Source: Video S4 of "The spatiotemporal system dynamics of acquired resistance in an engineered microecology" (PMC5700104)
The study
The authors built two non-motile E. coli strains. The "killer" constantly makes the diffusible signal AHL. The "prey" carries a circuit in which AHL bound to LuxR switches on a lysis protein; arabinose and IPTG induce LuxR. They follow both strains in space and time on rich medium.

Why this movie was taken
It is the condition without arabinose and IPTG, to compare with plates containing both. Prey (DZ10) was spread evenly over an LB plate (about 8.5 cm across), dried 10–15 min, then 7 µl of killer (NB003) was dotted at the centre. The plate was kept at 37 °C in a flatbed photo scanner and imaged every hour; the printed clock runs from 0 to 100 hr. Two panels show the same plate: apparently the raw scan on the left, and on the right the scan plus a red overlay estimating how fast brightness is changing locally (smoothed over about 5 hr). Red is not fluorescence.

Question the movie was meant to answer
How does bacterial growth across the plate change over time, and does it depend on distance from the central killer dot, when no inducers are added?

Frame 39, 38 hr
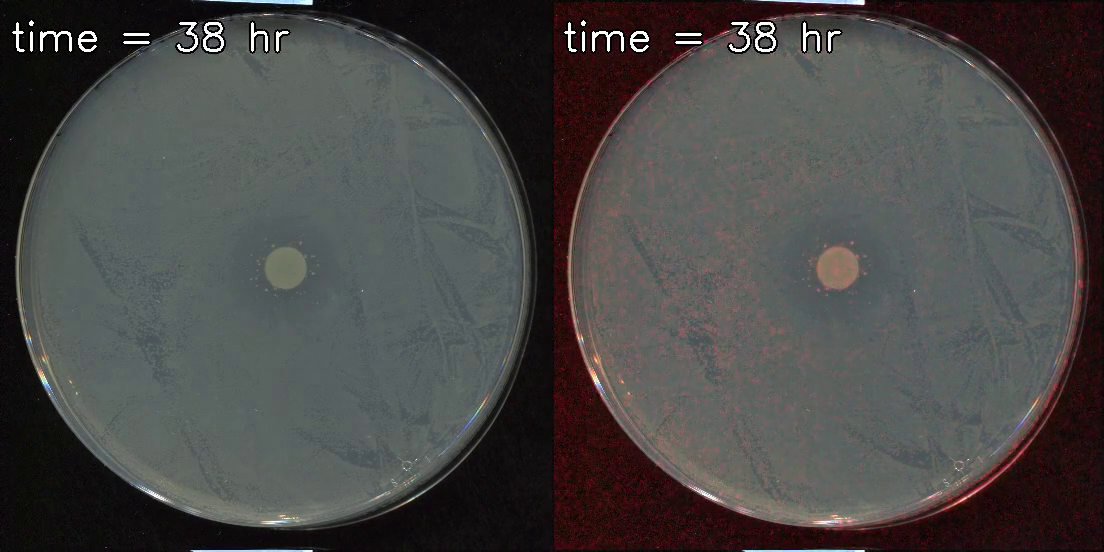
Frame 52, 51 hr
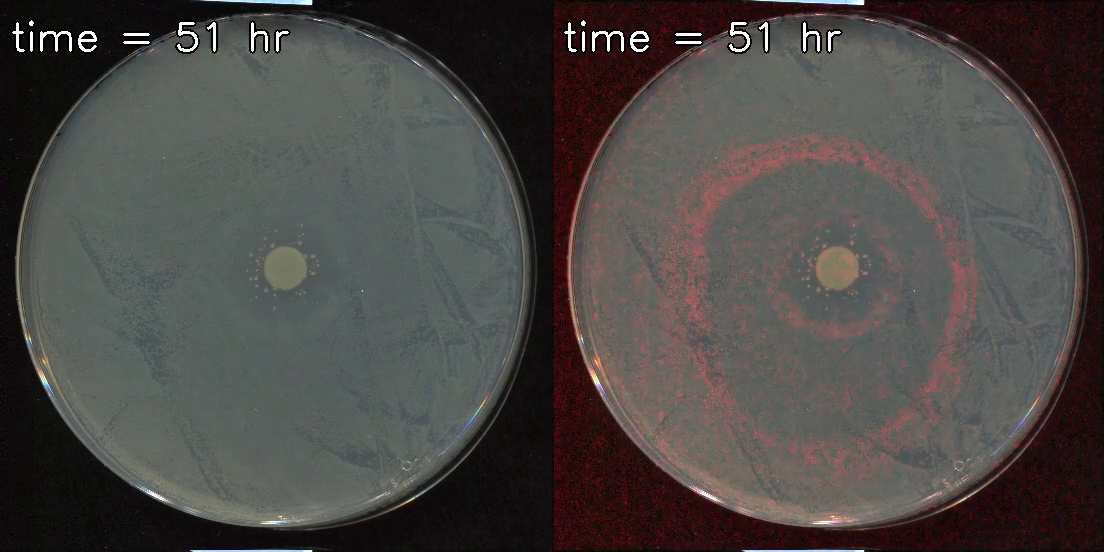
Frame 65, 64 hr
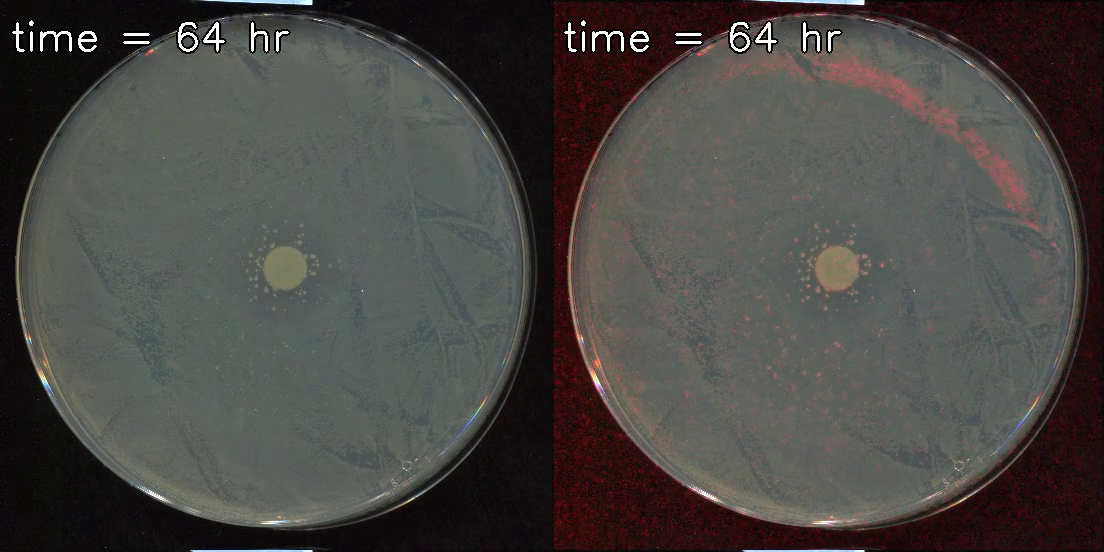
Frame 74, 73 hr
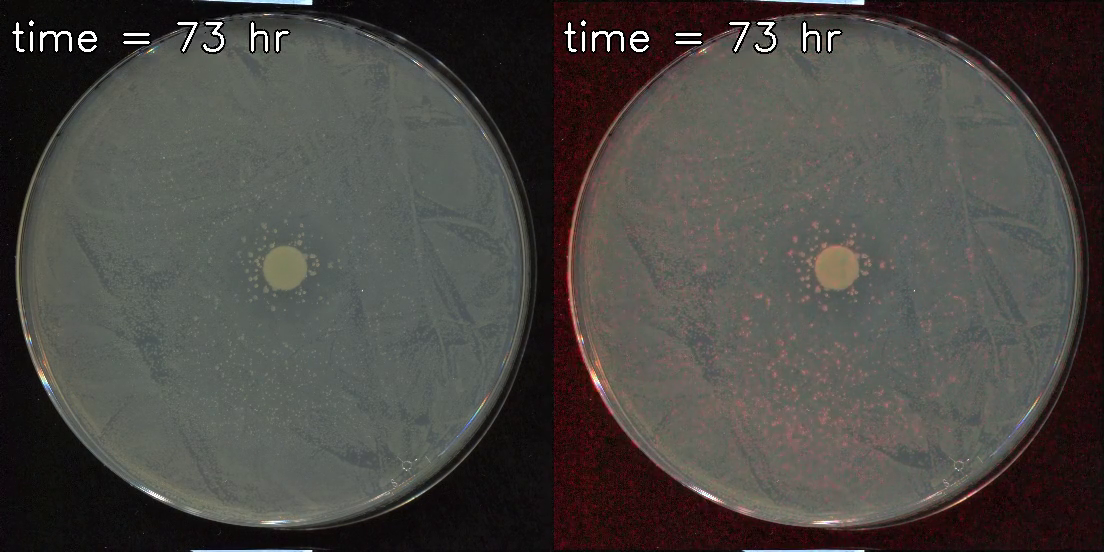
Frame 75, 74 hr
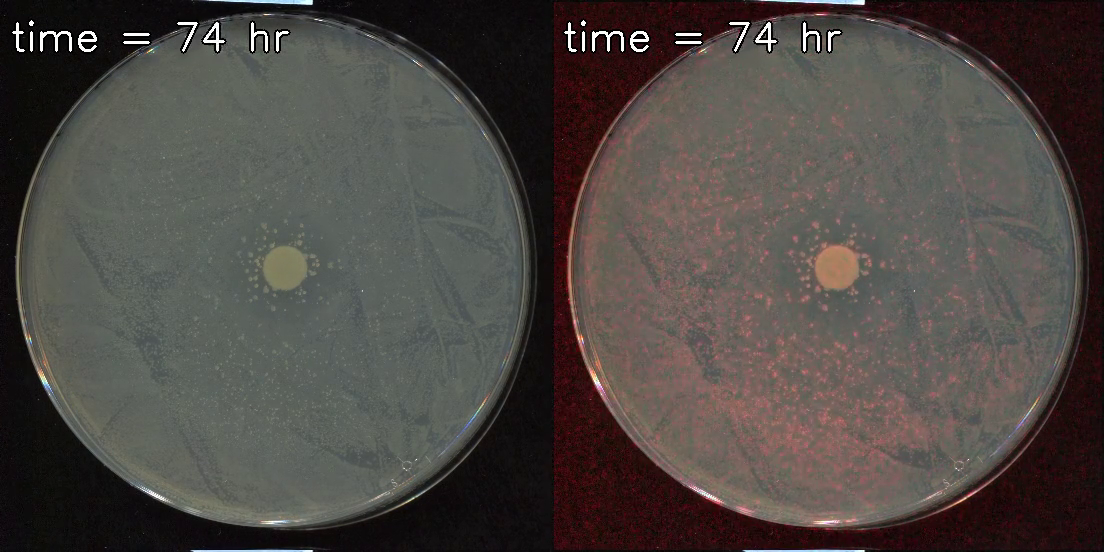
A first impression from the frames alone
A dimming front crosses the mature prey lawn at nearly constant speed without added inducers. Seen: long after the lawn has slowed, an arc appears at 40 hr, closes into a ring by about 45 hr and travels to the rim, where it is gone by 73 hr. My earlier measurements gave about 1 mm/hr on the slow side, holding steady from about 45 to 64 hr, and 1.6–1.8 mm/hr on the fast side. The raw lawn behind it stays dimmer by about a seventh of its built-up brightness. Known: a signal simply diffusing from a point should slow down, and non-motile cells cannot spread this fast by growth. Inference: each patch may trigger the next. Candidate relays are products of lysed cells, residual AHL-LuxR lysis, or a metabolic change such as ammonia and alkalinisation when E. coli burns amino acids in LB. The cells could be lysing, shrinking or changing their optical properties. The background predicts no such event, and the prey-only companion plate shows a similar front later, so the prey lawn itself may be excitable.

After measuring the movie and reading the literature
Late dimming ring crosses an engineered bacterial lawn
About 40 hours after plating, a ring of slight dimming really does sweep outward through the lawn of "prey" bacteria at roughly 1 to 1.6 mm per hour, but the authors already reported it as a "ring of death", its cause is untested, and a slow steady front was not seen on their larger plate.

What is missing comes first: nothing here tests whether cells die, what the trigger is, or whether one patch ignites the next.

The ring itself is real. In the raw scan of S4 a narrow band of falling brightness leaves the surroundings of the killer dot at about 39-44 hr and reaches the rim at about 54-70 hr, in all colour channels and in 4 of 4 sectors. The loss is 10-14% of the brightness the lawn had built up, while the corners of the scan do not change. The red overlay marks the size of change regardless of sign; this ring is dimming.

The first reader's speed is right in part. Upward and to the right the front keeps about 1 mm/hr; to the left and below it makes 1.4-1.6, and the first stretch is faster. A straight line beats a square-root law clearly in 9 of 12 directions, ties in 1 and loses in 2. The lawn does not simply stay dimmer: green brightness overtakes its earlier level at 4 of 4 sampled spots, though not near the upper rim.

Among 3 inducer-free plates of unmutated prey, 2 show a clean moving front (S4, S5). S5 has no killer. The third, the 13.5 cm plate, dims almost everywhere between about 33 and 44 hr, which looks more like local clocks than a relay. By eye, 2 of 2 induced plates show no dimming ring. Prey with a broken lysis gene (S6) shows no comparable band, only a faint late loss. I lean, at about 50%, to partial lysis by the leaky circuit in dense prey. Against this, the authors list no wave for PreyS2, in which they found no lysis-gene mutation.

The central finding is in the paper. It names the 'ring of death', shows it in Fig. 2A and S2, plots it in Fig. 2C, shows the prey-alone wave in Fig. S3, and says it probably outruns AHL diffusion and is not understood. Only the numbers and the large-plate timing are added.

One by-product: in S6, where the paper records no wave, a broad band of brightening spreads from the dot between about 18 and 42 hr, local median 1.8 mm/hr. It may be a second growth phase on plates containing 0.2% glucose. It is 1 plate; a link with the dimming front is a guess. My direction-by-direction fits for S6 and S16 in a check used wrong centres and are set aside.

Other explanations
Propagation. Pre-set local timing without a relay, about 45%. For: S16 arrival 5-95% is 33.5-43.5 hr over a 13.5 cm plate, local median 3.5 mm/hr, and near-vertical bands in the centred kymographs, with slight outward tilt in some sectors; S4's fast start. Against: S4's narrow ring and steady 1.0 mm/hr over about 20 mm. Not distinguished from a relay by any test here.
Trigger. AHL diffusing from the killer as sole cause, about 10%. For: S4 starts around the killer. Against: S5 has no killer; most S4 directions do not slow as sqrt(t), though 2 of 12 fit that better.
Gene-independent metabolic or pH change as sole cause of dimming, about 25%. For: plates contain 0.2% glucose; S6 has a killer-centred brightening front; S10 is listed as no wave despite no detected E mutation; faint late loss in S6. Against: no narrow dimming ring in S6. No pH data.
Scanner, drying or condensation artefact, under 5% in S4. For: S6 has some lighting drift (its top-strip value moves 43-46 late). Against, in S4: flat corners, all channels, ring geometry; authors report replicates.

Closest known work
PMC5700104 (opened; the source, the only paper opened): same event, same movie, same reading as apparent death that probably outruns AHL diffusion. Left as new: only numbers for speed and depth, and the S16 timing. Seen only as abstract openings, not opened: PMC8579308 (local metabolism and growth in E. coli colonies; related to the metabolic rival), PMC7372221 (mass lysis in E. coli warfare), PMC6411370 (non-motile colony expansion). Nine searches gave no other report of this front; they match titles and abstracts of open papers only.

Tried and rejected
Lighting or overlay artefact in S4: rejected. Pure sqrt(t) spread: worse in 9 of 12 directions, tied in 1, better in 2. Killer as necessary source: rejected by S5 (1 plate). Universal slow constant speed: not supported by S16. Permanent dimming: rejected in green, not in blue. 
MY OWN ERROR: in a check the radial centres for S6 (292,273) and S16 (480,450) were wrong. The dots lie near (260,273) and (430,445), so the centres were off by about 5 mm and 8 mm. Those direction-by-direction radii, speeds and linear-versus-sqrt comparisons (S6: linear lower in 5 of 8, residuals 1-3 mm) are not used as evidence. Claims on S6 and S16 now rest on centred kymographs and centre-free local speeds; these local speeds are biased high where timing is almost flat. 
S2, S7-S15 and S17 not opened in this session (limit of five).

